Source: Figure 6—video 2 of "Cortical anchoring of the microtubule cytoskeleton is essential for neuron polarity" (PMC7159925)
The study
The authors use living C. elegans to study how the microtubules of neurons are organised, and test the roles of three proteins: UNC-33 (CRMP), UNC-44 (Ankyrin) and UNC-119. Much of the work uses the PVD, a sensory neuron with long branched dendrites and one axon.

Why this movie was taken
To follow microtubules in the PVD over time. The neuron expresses tubulin fused to photoactivatable GFP (PA-GFP::TBA-1), shown in grey. A 405 nm laser switches on the GFP in a small region of the dendrite; free tubulin can diffuse away, while tubulin built into microtubules stays marked. Four labelled panels, top to bottom: wild type, unc-33(mn407), unc-44(hrt2), unc-119(ed3). Animals are anaesthetised L4 or young adults, imaged by spinning disk confocal at one frame per second. The clock (min:sec) runs from 00:00 to 03:15. No scale bar is visible in the frames supplied. The paper notes autofluorescent gut granules in other images; whether the bright spots here are these is not stated.

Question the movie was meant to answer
What happens to the photoactivated tubulin over a few minutes in each genotype?

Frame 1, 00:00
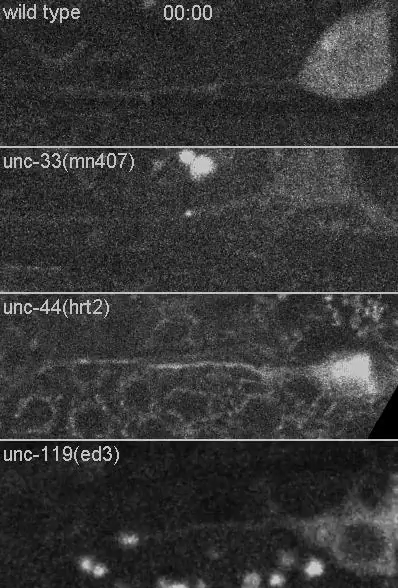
Each panel shows a PVD neuron's cell body and a dendrite leading away from it. Inside the dendrite, microtubules built from α/β-tubulin support the process and serve as tracks for dynein and kinesins. Other work shows that mature neuronal microtubules are mostly short, overlapping and stable, and that PVD microtubules point minus-end outward in the anterior dendrite but plus-end outward in the posterior one (PMC7904166). Keeping the array in place should require anchoring, and UNC-33, UNC-44 and UNC-119 are candidates: ankyrins link membrane proteins to the spectrin cortex, and CRMPs bind tubulin and microtubules. Photoactivation tests this by marking one patch of lattice. Loss of signal in place would suggest diffusion, subunit turnover or bleaching, whereas movement of the whole patch would mean that the polymers themselves slide.

The neurons appear to be at baseline, with no discrete marked patch yet. The wild-type, unc-33 and unc-119 dendrites are barely visible, as expected while most PA-GFP::TBA-1 is dark. The unc-44 dendrite already glows unevenly over a long stretch, perhaps from partial activation or higher expression, so brightness cannot be compared between genotypes. The unc-119 cell body surrounds a darker area, probably the nucleus. The compact bright bodies in the unc-33 and unc-119 panels, including one spot lying on each dendrite, may be granules. They are present before any activation and should not be read as marked tubulin.

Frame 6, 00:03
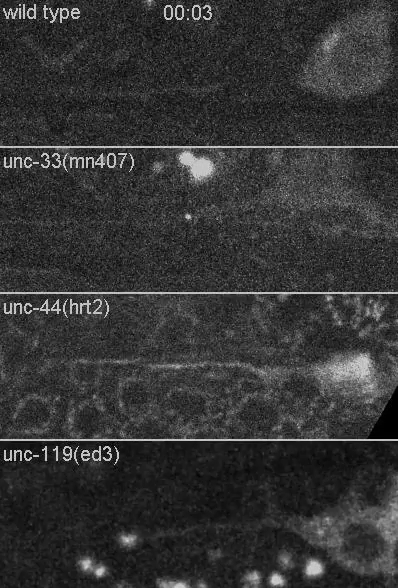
The neurons are still at baseline: no dendrite has gained a discrete marked patch, so these three seconds do not yet test whether microtubules move. The main change is a loss of fluorescence from the wild-type cell body, which dims steadily and fairly evenly while keeping its outline. The unc-44 cell body and dendrite also fade, but the dendrite's brighter stretches stay in place, so nothing suggests that its polymers are sliding.

Bleaching of already fluorescent PA-GFP::TBA-1 by the imaging light is the likeliest cause. Depolymerisation alone would release tubulin into the cytosol without removing its fluorescence from the cell body, and export down a thin dendrite would be too slow. Slight focus drift may contribute. The compact bodies outside the unc-33 and unc-119 neurons barely dim, which fits autofluorescent granules. The unc-119 neuron shows no clear trend. Any later loss of signal from a marked patch must therefore be judged against this bleaching.

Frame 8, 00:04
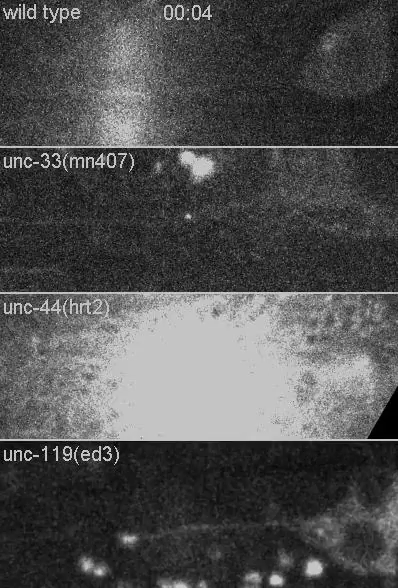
The wild-type and unc-44 dendrites are now being hit by the 405 nm pulse, which should be converting dark PA-GFP::TBA-1 to its fluorescent form. The glow itself is not marked tubulin: it appears within one second and spreads far beyond the thin dendrite into surrounding tissue, as a band in wild type and a saturated patch in unc-44. It is probably laser light and the tissue fluorescence it excites, so its width says nothing about how much tubulin was marked or whether microtubules moved.

The light should mark free dimers and polymerised tubulin alike. Once the flash ends, free tubulin should diffuse away, while lattice-bound tubulin should persist as a patch. In unc-44, the dendrite already glowed before the pulse, so only the added signal will count as a new mark.

The unc-33 and unc-119 neurons show no flash and remain at baseline. The wild-type cell body keeps fading, consistent with bleaching.

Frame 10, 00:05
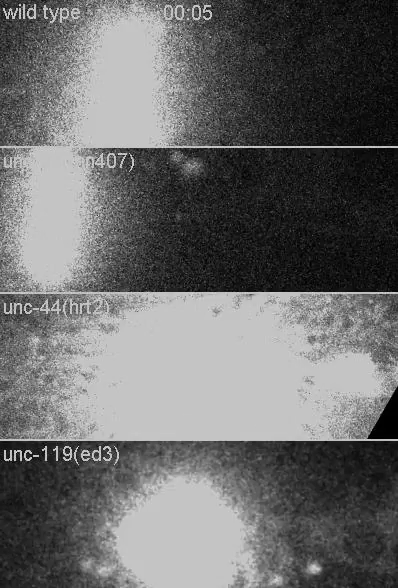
All four dendrites are now under the 405 nm pulse, so the marking step is in progress in every genotype. The flash has begun over the unc-33 and unc-119 dendrites, away from the cell body, and has strengthened to saturation in wild type. Within the lit stretch, PA-GFP::TBA-1 should be converting in both free dimers and lattice, but the glare hides the dendrites, so neither the size of the marks nor any microtubule movement can be judged.

The wild-type and unc-119 cell bodies almost vanish as the flash peaks. Neither bleaching nor depolymerisation is likely to be the main cause, because the autofluorescent-looking bodies beside the unc-33 dendrite, which barely faded before, dim abruptly too. Imaging excitation or display scaling probably changes during the pulse.

In unc-44, the glow strengthens around the cell body as well. Scattered light could be activating tubulin there, so a later somatic signal need not have travelled from the dendrite.

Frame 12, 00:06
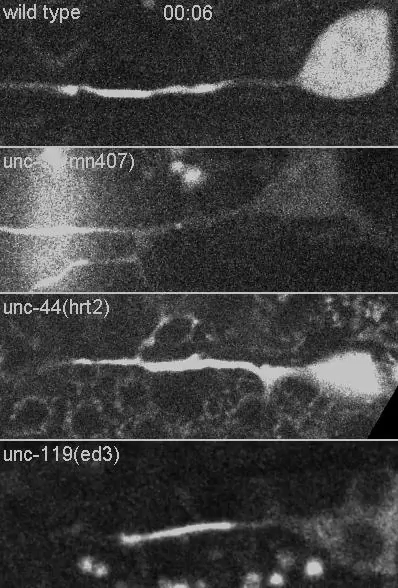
The wild-type, unc-44 and unc-119 dendrites now carry marked tubulin: as the flash ends, PA-GFP::TBA-1 shines along a stretch of each. The wild-type and unc-119 marks are well defined, with a dim dendrite between mark and cell body, giving a starting position for judging movement. The distal end of the unc-119 mark runs into the spot already present at baseline, so the front will be the more reliable edge there. Both free dimers and lattice probably contribute still, since one second allows diffusion over only a few micrometres. Brightness variations within the wild-type mark may reflect uneven microtubule density, dendrite thickness or focus.

In unc-44, the mark runs almost into a saturated cell body, so its proximal edge is a poor reference. The unc-33 dendrite is emerging through residual flash, together with a second lit process, perhaps a branch, so its starting mark is not yet clean.

The wild-type cell body returns about twice as bright as at 00:00, too fast for synthesis or transport. Scattered 405 nm light has probably activated its tubulin directly, and may also have recovered reporter driven dark by imaging, as happens in another GFP-based sensor (PMC5987426). Somatic signal therefore need not have come from the mark.

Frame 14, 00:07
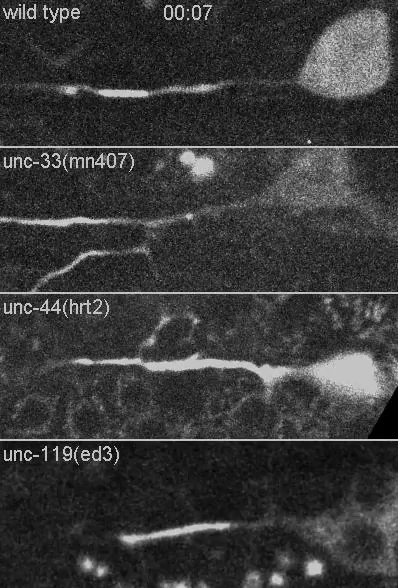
All four dendrites are now clear of the 405 nm flash, so the unc-33 neuron finally has a usable starting mark. Its PA-GFP::TBA-1 shines along the main dendrite and a second process, which a faint link to the dendrite suggests is a branch. Both contain activated tubulin, so later signal in either need not have come from the other.

The unc-33 dendrite, its small bright spot, the branch and the neighbouring granules all shift together, by about the same amount. The animal or field therefore moved; microtubules did not slide within the dendrite. Later displacement there must be measured against these landmarks.

In wild type, the brightest core of the mark stays put while its flanks dim. Free dimers diffusing away could contribute, but the cell body dims too, so bleaching or an imaging change probably explains part of it. The core is near saturation and could hide some loss. The unc-44 and unc-119 marks hold their positions; one second is too short to show that their arrays are anchored.

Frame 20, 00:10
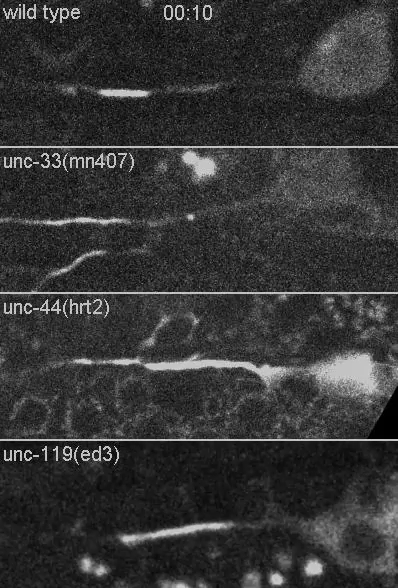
The unc-33 neuron's microtubules are already moving, in opposite directions in its two processes. In the branch, both ends of the PA-GFP::TBA-1 mark retreat away from the junction with the main dendrite from about 00:08, and the stretch nearest that junction darkens. Fading would shorten a mark in place, but here the whole mark shifts. In the main dendrite, the front edges toward the cell body and the rear of the brightest stretch follows, while the nearby spot and granules hardly move. Uneven dimming still blurs the main mark's edges, so the branch is the firmer evidence of sliding.

The wild-type dendrite is separating into a persistent core and fading flanks. Free dimers leaving could contribute, but the flanks and the cell body fade with the same half-time, about two seconds, and loss through a thin dendrite could not empty a cell body that fast. Bleaching or reversible darkening probably dominates. The core is saturated and hides most of its own loss, but both of its edges hold their positions, giving no sign of sliding.

In unc-44, the saturated area of the cell body shrinks, consistent with bleaching, while the dendritic mark stays in place. The unc-119 mark persists without clear displacement.

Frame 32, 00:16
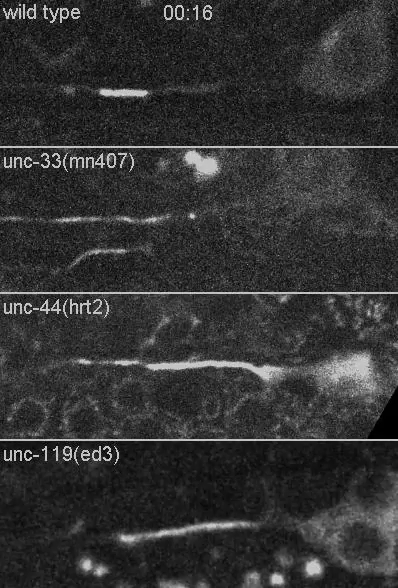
The unc-33 neuron is now clearly sliding microtubules toward the cell body in both processes. In the branch, the mark's earlier retreat ends at about 00:12. Both ends of the PA-GFP::TBA-1 mark then turn and advance along the bend, and the vacated distal stretch goes dark; diffusion would spread the mark and bleaching would fade it in place. The main dendrite's mark also advances and splits into segments, suggesting that microtubule groups move at different speeds. The small bright spot and granules barely move, ruling out animal motion. Motors probably drive this on an array left poorly anchored without UNC-33, and the turn in the branch shows that the direction is not fixed.

The front of the unc-119 mark extends toward the cell body while the stretch beside the old distal spot starts to dim more than the middle. This hints that the whole mark is leaving that end, but the spot hides the true rear, and polymerisation incorporating marked tubulin could also extend the front.

The wild-type core stays in place while flanks and cell body fade, consistent with a held lattice plus bleaching and perhaps diffusion. The unc-44 mark shows no clear displacement.

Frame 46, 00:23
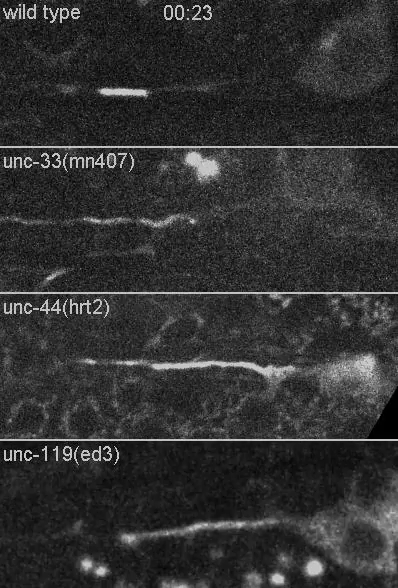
The unc-33 branch now turns again, so its microtubules clearly slide both ways. Its marked PA-GFP::TBA-1 segment first continues toward the cell-body side, then reverses after about 00:18 and runs back around the bend within about five seconds, leaving the straight stretch dim. It covers more than its own length in that time. Growth or diffusion would not carry a compact mark away like this. Opposing motors or released elastic strain could explain the repeated reversals.

In the main unc-33 dendrite, the rear of the mark keeps moving toward the cell body while its front nears the bright spot and slows. The segments become wavier, suggesting microtubules buckling under compression, perhaps against an obstacle.

The rear of the unc-44 mark shifts slightly toward the cell body, but a neighbouring branch shifts with it by the same amount, so the neuron or tissue moved rather than the polymer. A thin strand beyond the swelling seems to lengthen, which could be local sliding or growth. In unc-119, the leading end nears the cell body and the stretch next to the old distal spot keeps dimming, consistent with a mobile array. The wild-type core holds both edges.

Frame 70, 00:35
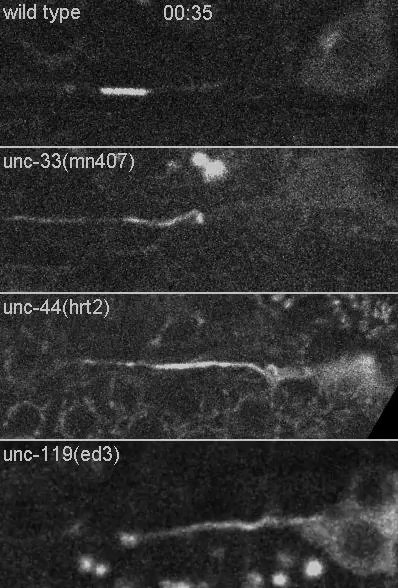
The unc-33 microtubules are packing against a stalled front in the main dendrite. The rear of the PA-GFP::TBA-1 mark keeps moving toward the cell body, while its front gains no ground relative to the neighbouring granules and folds into a hook. The gap between segments closes and the mark shortens; gentle waviness alone would not shorten it this much, so microtubules are probably sliding into greater overlap as well as buckling. The branch's mark runs to the edge of the view and is gone by about 00:31, probably by continuing its retreat out of view or focus.

The unc-119 array now looks clearly mobile: the mark reaches the cell body as its rear clears the stretch next to the old distal spot. That spot was there before activation, so it is probably a granule and not a stationary set of marked microtubules. Movement of both ends favours sliding over growth, and a new kink near the cell body suggests local compression.

The unc-44 mark's rear shifts only slightly, while a small loop at the swelling may be microtubules curling. The wild-type core stays fixed.

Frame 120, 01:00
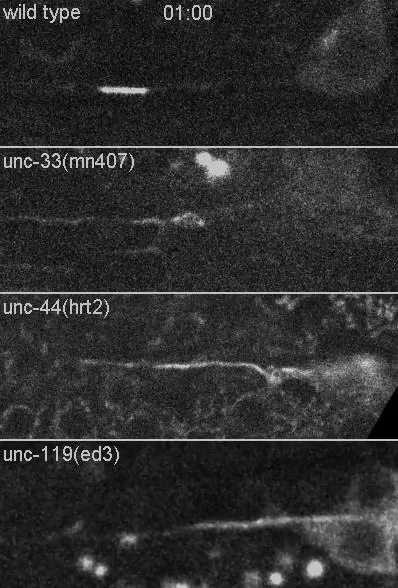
The unc-119 array is now sliding into the cell body. The PA-GFP::TBA-1 mark's rear and front have both advanced and its front crosses into the soma, which growth at one end would not explain. The pre-existing spot and the granules do not move, ruling out animal motion. The kink flattens for a moment at about 00:55 and then partly returns, so compression near the soma is only briefly relieved.

The unc-33 main dendrite now shows a reversal as well. Its rear segment slides away from the cell body between about 00:40 and 00:50, opening a gap, then comes back and closes on the stalled front by 01:00. The front stays beside the bright spot throughout, with its hook reshaping into an arch, so segments of one array can move independently. In the branch, faint marked polymer is visible from about 00:39, and a weak segment creeps toward the junction between about 00:45 and 00:55. It cannot be identified with the earlier bright mark, and focus could contribute.

In unc-44, the loop at the swelling opens after about 00:39, and a bright strand runs on toward the soma. The curled microtubules probably straightened and slid past the obstruction. The mark's rear stays nearly still, so only some polymers need be moving, and growth could contribute. The wild-type core stays fixed, showing that its lattice is both stable and held.

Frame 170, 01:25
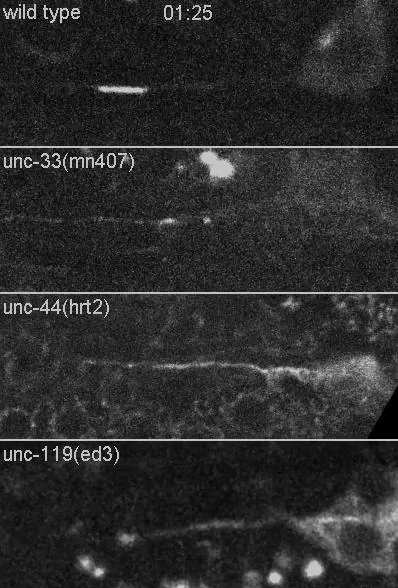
The unc-33 and unc-119 fronts both pull back, so loose microtubules here do not simply flow into the cell body. In unc-33, the arch flattens and draws back from the bright spot by about 01:15, leaving a gap while the spot stays put. Some marked polymer bends toward the branch between 01:04 and 01:12, so microtubules may be sliding into it. Released compression or opposing motors could drive this retreat. A short bright segment then rests at the junction.

The unc-119 mark's front withdraws from the soma between about 01:03 and 01:09, while its faint tail shifts only slightly outward, so the mark shortens and brightens in the middle, probably by bunching. The front then re-enters the soma within a few seconds, faster than new growth would be expected to extend it. By 01:25 the bright stretch there is separated from a dimmer dendritic stretch by a gap, so the array has probably split into groups that move independently, although focus may exaggerate the dimming.

In unc-44, the strand now takes a straighter path above the swelling, while the mark's rear stays nearly still, suggesting continued local rearrangement. The wild-type core again holds both edges.

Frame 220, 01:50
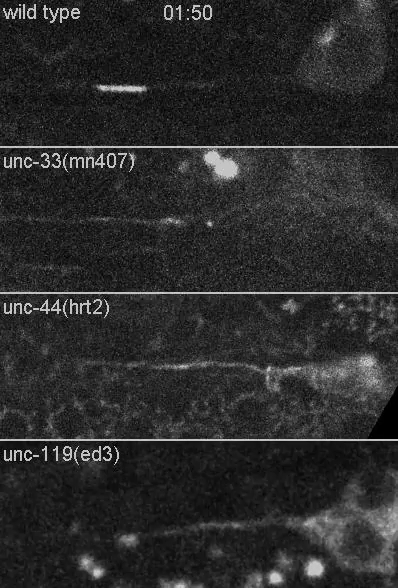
The unc-44 microtubules buckle repeatedly as they push and slip past the swelling. The strand beyond it loses definition by about 01:29, while the stretch just before it brightens, probably because polymers pull back or bunch up there. At 01:41 the strand dips into the swelling and short crosswise bright segments appear on its soma side, and by 01:46 it forms a tight loop that persists. The smooth dendrite behind barely moves, so this looks like local compression of stiff polymers rather than whole-animal motion. Opposing motors acting on a weakly anchored array are a likely cause.

In unc-119, the strand in the soma vanishes by 01:29, while the soma stays diffusely bright; it may have slid on or left focus, and rapid disassembly cannot be excluded. A faint arch briefly spans the gap by 01:46, suggesting some polymer still links dendrite and soma.

The main unc-33 front stays short of its bright spot, while faint branch signal appears farther out, perhaps from renewed sliding. The wild-type core remains fixed.

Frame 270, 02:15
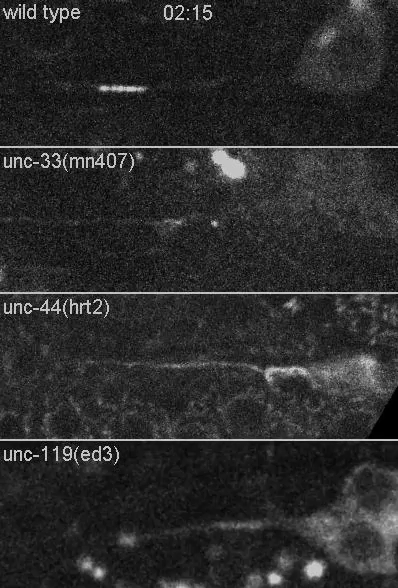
The unc-44 microtubules release their tight loop and re-route through the swelling. The loop stays upright until about 02:02, with an arch on its soma side, then rounds into a ring by 02:11 and opens within seconds into one continuous bright arch toward the cell body. The smooth dendrite behind shows little net advance, so polymer already stored in the loop was probably straightened by its own elasticity or pulled through by motors. This supports buckling over a fixed structural loop.

The unc-119 mark loses its bright link to the soma after about 01:58, and its mid-dendrite stretch edges toward the soma by up to about a third of its length by 02:15. Slow sliding is plausible. The soma's appearance also changes, so focus may account for the lost link.

The main unc-33 segment holds its place at the junction. The gap to the bright spot widens slightly, but the spot creeps toward the soma together with the granules, so this is not polymer retreat. Faint signal bending toward the branch suggests some slack or sliding there, and the distal branch signal fades out. The wild-type core keeps its position, looking more beaded as it dims, consistent with bleaching revealing uneven labelling within a held lattice.

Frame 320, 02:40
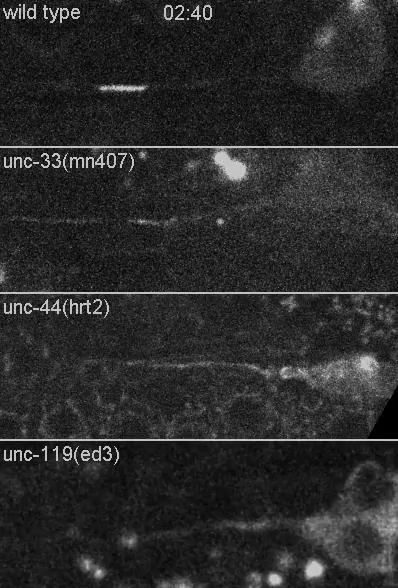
The unc-44 microtubules release their stored bend toward the cell body, then buckle again just beyond the swelling. The arch flattens into a straight strand by about 02:19 and merges with the soma's glow by 02:23. A bright curl appears at the far side of the soma by 02:27 and compacts by 02:40. Polymer has probably slid in and coiled there, although I cannot follow one strand all the way, and rotation into focus is possible. A fresh hook forms on the soma side of the swelling by 02:36 and tightens into a small ring. Compression therefore recurs, though not at exactly the same point, probably from motors acting on a poorly held array.

In unc-33, the bright segment near the junction curls into a tiny ring at about 02:30, then opens and slides away from the soma. Both its ends move back, and fainter marked stretches farther out move with it, while the spot and granules hold or shift slightly the other way. This is coherent backward sliding, and refocusing alone would not displace the whole array.

The unc-119 mark shows little net movement, so its mobility is intermittent. The wild-type core remains fixed.

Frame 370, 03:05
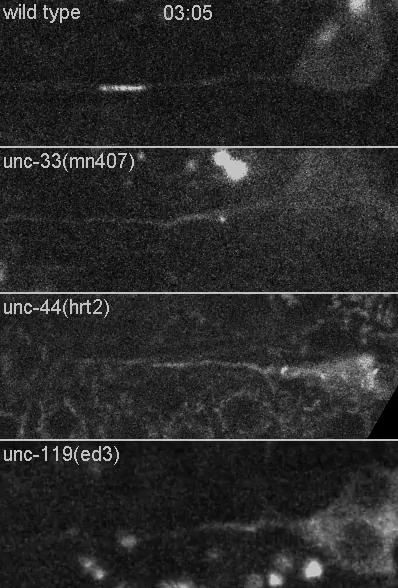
The unc-33 microtubules are pushing toward the cell body again and buckling at the same place. The gap before the bright spot fills by about 02:48. The strand then bows into a hump by 02:52, which steepens against the spot by 03:01 and flattens by 03:05, still reaching the spot. The spot and granules move much less, so this is polymer sliding forward, compressing and relaxing. The repeat suggests a lasting obstacle or pinning point there, with motors probably supplying the push.

In unc-44, the compact curl in the soma opens into a clear loop by about 02:56, then looks crumpled by 03:05. This supports polymer having coiled there, although rotation could change its outline. The ring just beyond the swelling elongates, then shrinks to a short hook as its stored bend is probably released.

The unc-119 mark withdraws slightly at most; the soma's fading upper outline probably reflects focus. The wild-type core keeps both edges fixed, as expected for an anchored array.

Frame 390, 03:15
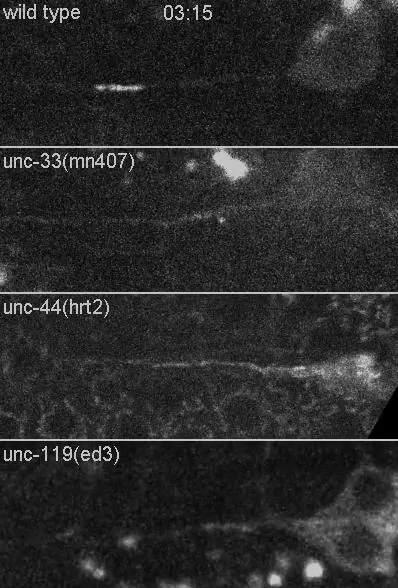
The unc-44 microtubules end the movie still rearranging just beyond the swelling. The short hook persists until about 03:14, then by 03:15 gives way to a narrow, elongated loop closer to the soma, while the smooth dendrite behind barely moves. Stored bend has probably been pulled forward or sprung open again. The coil in the soma loses its crisp bars, through loosening or rotation out of focus.

The unc-33 strand stays near its bright spot and fades, without clear net sliding; faint signal at the bend toward the branch comes and goes. The unc-119 mark also holds its place, and its soma's upper outline returns, supporting focus as the cause of the earlier fading.

In wild type, the core and cell body shift slightly together, so the animal moved rather than the polymer. Over three minutes, wild-type lattice stays marked and in place, whereas all three mutants showed marked polymer moving. Their microtubules therefore persist but are poorly held, consistent with UNC-33, UNC-44 and UNC-119 helping to immobilise the array.

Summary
Microtubules support the PVD dendrite and serve as its transport tracks, so the array must be held in place as well as kept stable. Photoactivation from 00:04 marked a stretch of PA-GFP::TBA-1 in each dendrite, visible in all four by 00:07. In wild type, the flanks faded within seconds at the same rate as the cell body, probably mostly by bleaching or reversible darkening, while a core held its length and position to within about a tenth of its length until 03:15. In unc-33, marked polymer was sliding by 00:10. The branch mark moved outward, turned toward the soma after 00:12 and reversed again after 00:18; the main mark packed near a bright spot, and parts of it slid back at 00:40–00:50 and 02:30–02:40. In unc-119, the mark entered the soma by 01:00, its front withdrew and re-entered, and a remaining stretch later moved little. In unc-44, polymer looped and straightened repeatedly at and just beyond a swelling. Motors probably drive these movements.

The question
Lattice-bound tubulin stays in place in wild type but moves in all three mutants. The movie answers this clearly for wild type (00:23 against 03:15) and unc-33 (00:08–00:35). For unc-119 the evidence is good: front and rear both advance by 01:00, though focus clouds later frames. For unc-44 it is partial: looping at 01:50–02:15 shows rearrangement, but prior glow obscures net sliding, and the rear's small early shift matches a neighbouring branch. The result fits all three proteins helping to immobilise microtubules. With one neuron per genotype, the movie cannot give frequencies, compare severity, identify the motor or show that the proteins anchor microtubules directly.

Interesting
1. Buckling recurs in the same regions: near the unc-33 spot (00:35, 02:52), at the unc-44 swelling (00:35, 01:50) and slightly closer to the unc-44 soma (02:36). Branch points or residual attachments could resist sliding. I am confident of the recurrence, less of the cause. Co-imaging membrane and microtubules would test it, as would laser-cutting the polymer behind a bend to see whether it relaxes.

2. Sliding reverses direction, in the unc-33 branch (00:12, 00:18), in the main unc-33 dendrite (00:40–01:00, 02:30–02:50) and at the unc-119 front (01:03–01:12). I am sure of the reversals. Kinesin-1 is a good candidate for the push: in the study's companion movie (Figure 7—video 1), the mark stays put when unc-33 is combined with unc-116 (kinesin-1) or klc-2 (its light chain), but still slides and briefly reverses with unc-104 (kinesin-3). Those are single animals. Whether the backward movements need dynein or are elastic recoil is open; removing dynein in each mutant, while tracking marks against fixed landmarks, would separate these.

3. The unc-33 and unc-119 marks end much dimmer than the wild-type core. Loose lattice might also turn over faster, but dispersal, focus, unequal activation and early saturation of the wild-type core could explain it; my confidence is low. Integrated mark intensity in z-stacks, with bleaching controls and matched activation, would test this.

